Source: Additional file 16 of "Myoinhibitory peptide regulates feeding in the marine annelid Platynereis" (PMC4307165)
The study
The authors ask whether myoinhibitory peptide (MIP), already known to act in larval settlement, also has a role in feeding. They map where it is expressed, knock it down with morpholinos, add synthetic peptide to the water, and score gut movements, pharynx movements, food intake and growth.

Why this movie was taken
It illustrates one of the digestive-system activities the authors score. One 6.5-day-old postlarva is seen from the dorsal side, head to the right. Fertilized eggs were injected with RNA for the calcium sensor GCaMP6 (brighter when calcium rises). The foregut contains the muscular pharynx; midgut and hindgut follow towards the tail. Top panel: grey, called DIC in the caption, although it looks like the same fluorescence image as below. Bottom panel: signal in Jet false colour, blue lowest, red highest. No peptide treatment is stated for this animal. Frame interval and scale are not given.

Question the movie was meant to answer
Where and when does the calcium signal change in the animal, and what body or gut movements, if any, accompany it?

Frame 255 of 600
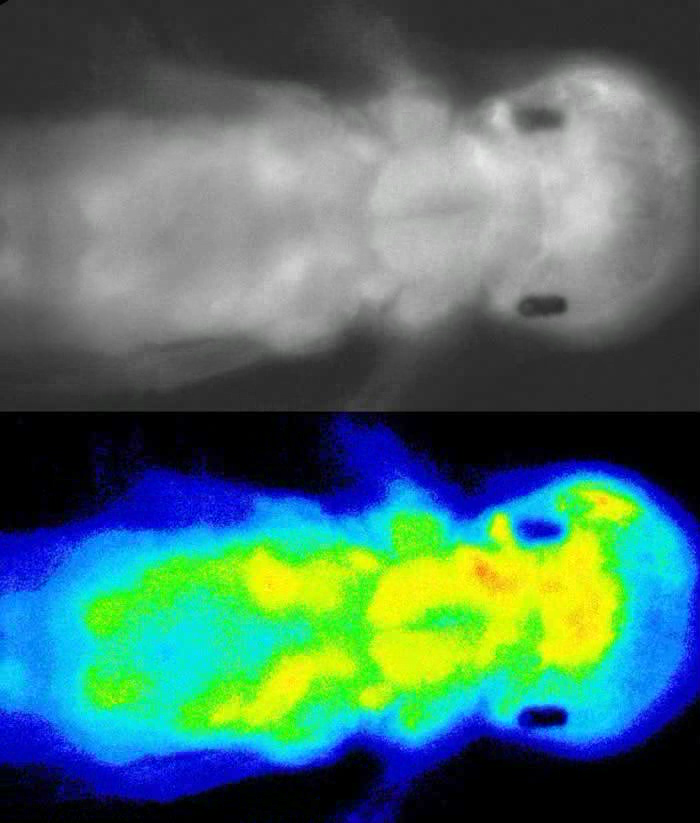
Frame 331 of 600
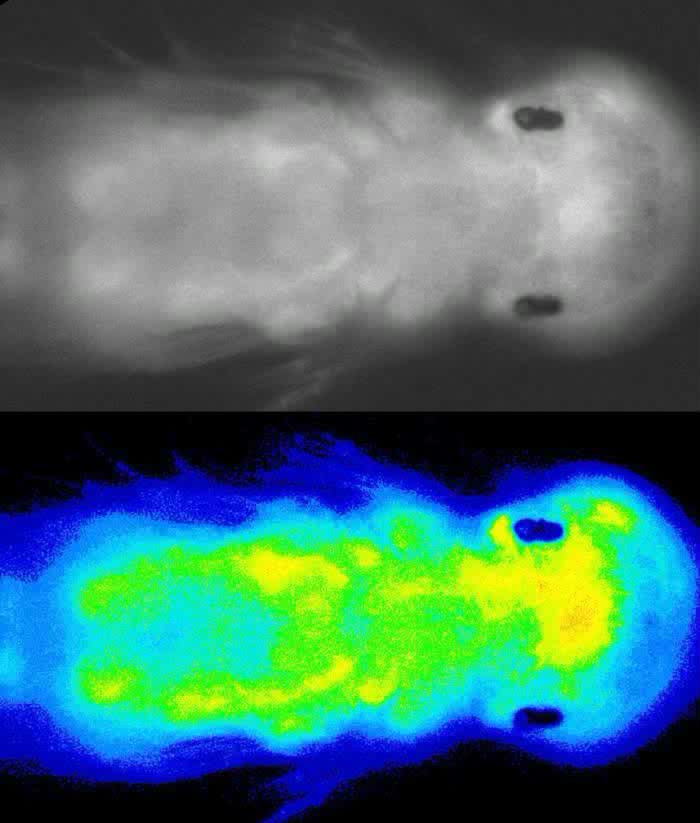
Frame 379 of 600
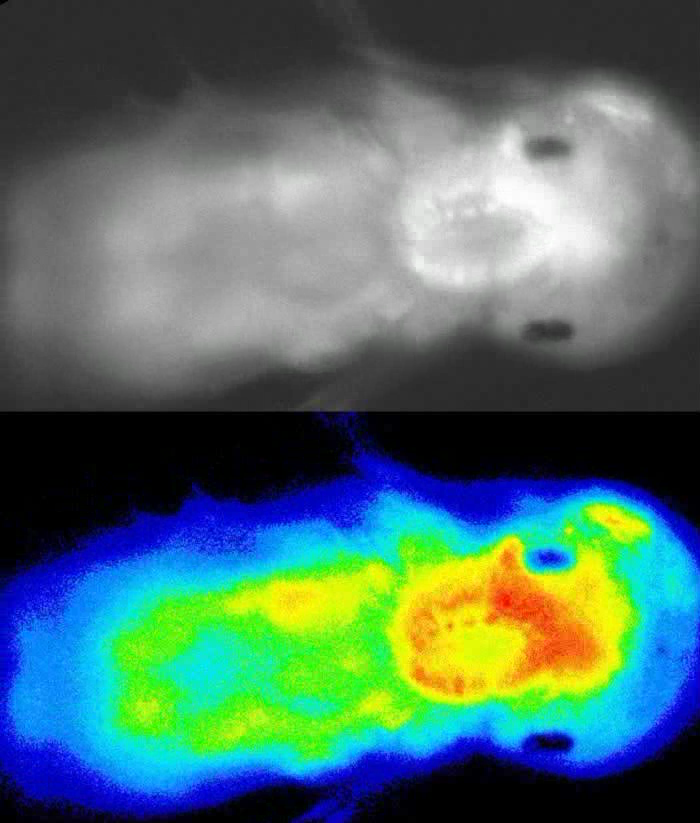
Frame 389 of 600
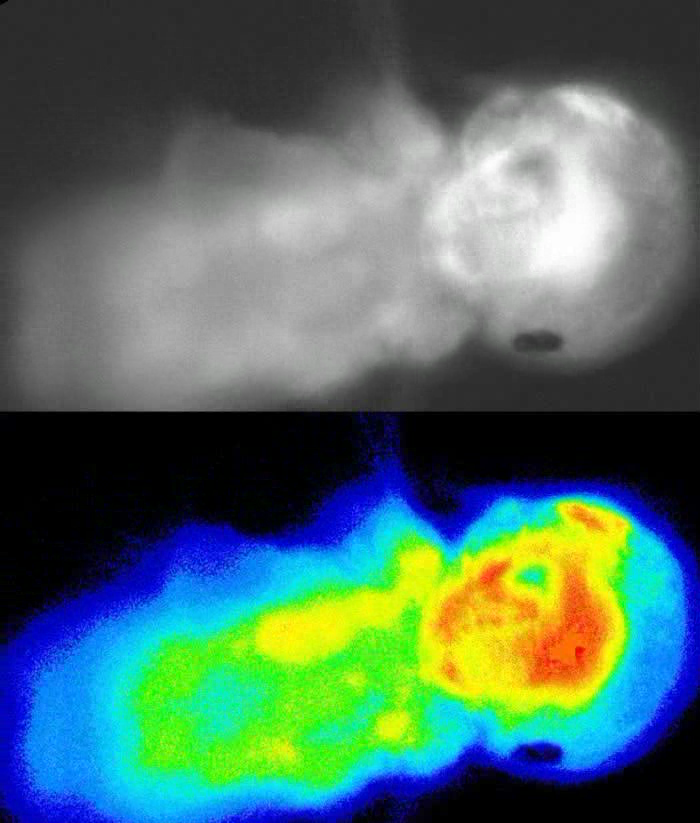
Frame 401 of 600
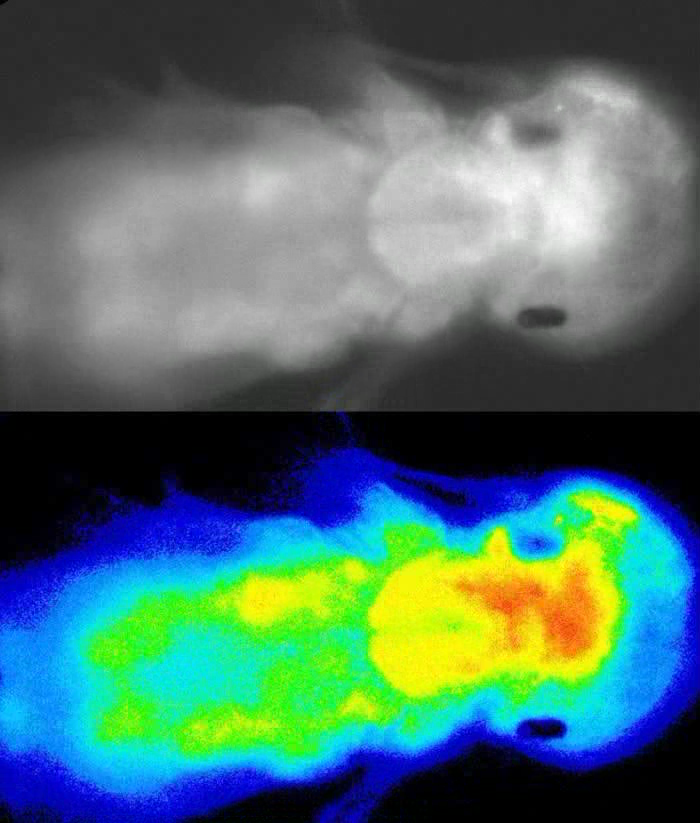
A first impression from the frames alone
Two kinds of pharyngeal bout, already different at onset, before any body twist. Seen: in bouts two (233-240) and five (561-566) the centre becomes darker than the tissue seen there at rest, inside a moderately bright wall. In bout three (374-378) the centre brightens. In bout one the two halves meet at a thin seam. At frame 376 the wall is roughly as bright as at frame 240, yet the centre is not dark, so glare from a brighter wall does not easily explain the difference. The dark-centre bouts bring no large twist; the other three do. Inference: the animal may select between two motor programs, a lumen-opening stroke and a thrust with body twist, rather than running one program at different strengths. Different fibre sets would then be recruited from the first frames. Five bouts in one animal is a small sample, and focal plane could differ between bouts.

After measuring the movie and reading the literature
A young worm's pharynx can gape or clench
In one young marine worm, two of five bursts of throat-muscle calcium began with the throat pulling open and three began with its halves close together, a difference present at equal muscle brightness within the first few frames, but the body movements that follow overlap and five bursts cannot show two separate motor programs.

A nereid's pharynx is a muscular tube that can dilate, squeeze and be thrust forward. Some tests come first as limits. I could not test many bouts, volumetric depth, muscle identity or bouts of matched total strength. The one test I could make of the proposed link, that a dark centre predicts little movement, came out against a clean split: over about forty frames the heads moved 19, 22, 45, 94 and 32 px in bouts one to five, so closed-seam bout one moved least. Its twist came later, with a second brightening.

The onset contrast itself is real in this animal. At a wall rise of 25 grey levels the centre had risen by 9-12 levels in three of five bouts and fallen by about 13 in two of five; resting noise is about one level. Glare cannot reverse the sign at equal wall brightness. The lit bands also stand 100-123 px apart in the gaping bouts against about 61-84 px in the others. Eye spacing changes in the expected direction, but weakly at matched level. Fine detail overlaps between groups, although the upper eye is least sharp in the gaping bouts, so a small tilt or focus effect remains possible.

Two fixed programs do not follow. One of the two gaping bouts, the fifth, changes branch: at nearly constant wall signal its centre goes from -12 to +20, the eyes draw together and the pharynx moves forward. The gaping bouts are also the two weakest, so drive strength is tangled with bout kind, and bout four starts before bout three has recovered. In the DIC movie of another animal, one of two extension episodes contains a midline gape. The best-supported reading is two components, gape and clench-with-thrust, that can be mixed or sequenced. The muscles behind them are inferred, and jaw opening fits as well as lumen dilation.

The source paper says the pharynx's fibre types permit sucking and swallowing, but pools all events as extensions; Fig. 4B shows only a closed-seam frame. The nearest paper I opened shows C. elegans switching pharyngeal output through localised muscle calcium, with causal tests. What remains new is a description: two of five bouts in one worm open with a gape. A useful next step would be many bouts per animal, in volume, with algae present, compared at matched strength.

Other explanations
R1. Two discrete programs selected at onset, about 0.12. For: two branches at onset in 5 of 5 bouts. Against: 1 of 2 gaping bouts crosses branch; movement ranks overlap; 1 of 2 DIC extension episodes contains both actions.
R2. One program whose recruited muscles depend on drive strength, about 0.2. For: peak wall dF ranks B1 84, B3 66, B4 60, B2 55, B5 35, so the two gaping bouts are the weakest (pharynx-mean ranks alike, but includes the centre and so is not independent). Against: opposite sign at equal wall level within about 1-4 frames; B2 (55) is close to B4 (60). Not excluded, since strong drive could recruit extra muscle from the start.
R3. Glare or clipping alone, about 0.02. Against: matched wall levels and wider band separation.
R4. Focal plane or head tilt putting other muscle over the lumen, about 0.06 as sole cause. For: single-plane wide-field view; upper-eye sharpness lowest in B2 and B5. Against: pre-bout eye spacing (183-188 px) and angle do not divide the bouts, fine-detail index overlaps, bands move apart.
R5. Jaw opening rather than lumen dilation: compatible with the best explanation and not distinguishable here.

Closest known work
Nearest opened: PMC8331187 (passages), C. elegans pharynx, where feeding and spitting use differently localised muscle calcium and the opening of lumen and valve becomes uncoupled. Same: one pharynx, different muscle calcium patterns, different outputs. Different: another phylum and anatomy, causal tests there and none here. What is left as new is only the description, in one Platynereis postlarva, that 2 of 5 pharynx calcium bouts begin with a gape and 3 of 5 do not.
PMC4307165 (source, passages): names the fibre types and sucking/swallowing capacity; pools bouts as extensions.
PMC13241245 (passages): Glycera pharynx anatomy in fixed specimens; ring, retensor and longitudinal muscles in protrusion and retraction, with comments on nereids; no calcium or bout-to-bout data.
Not opened, abstracts only: PMC8222659 and PMC5654236 (Aplysia, distinct feeding motor programs), PMC12387772 and PMC9876572 (Platynereis connectome and somatic muscles).
The 8 searches returned no paper on bout types in the Platynereis pharynx.

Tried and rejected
Glare and clipping: rejected as sole cause. Repeated frames: none. Focus: not the whole cause, not fully excluded, since upper-eye sharpness is lowest in the two gaping bouts. Dark centre predicting little movement: fails in equal windows, because B1 moves least (19 px); the one-in-ten chance figure in my earlier version is withdrawn because the grouping was made after seeing the bouts and depends on the window. Eye spacing as an independent confirmation: right sign but weak at matched wall level. Eye tracking fails at about frames 70-88 and those values are unused. The automatic slit area in Additional file 15 follows focus and position as well as gape, so only the images are used.

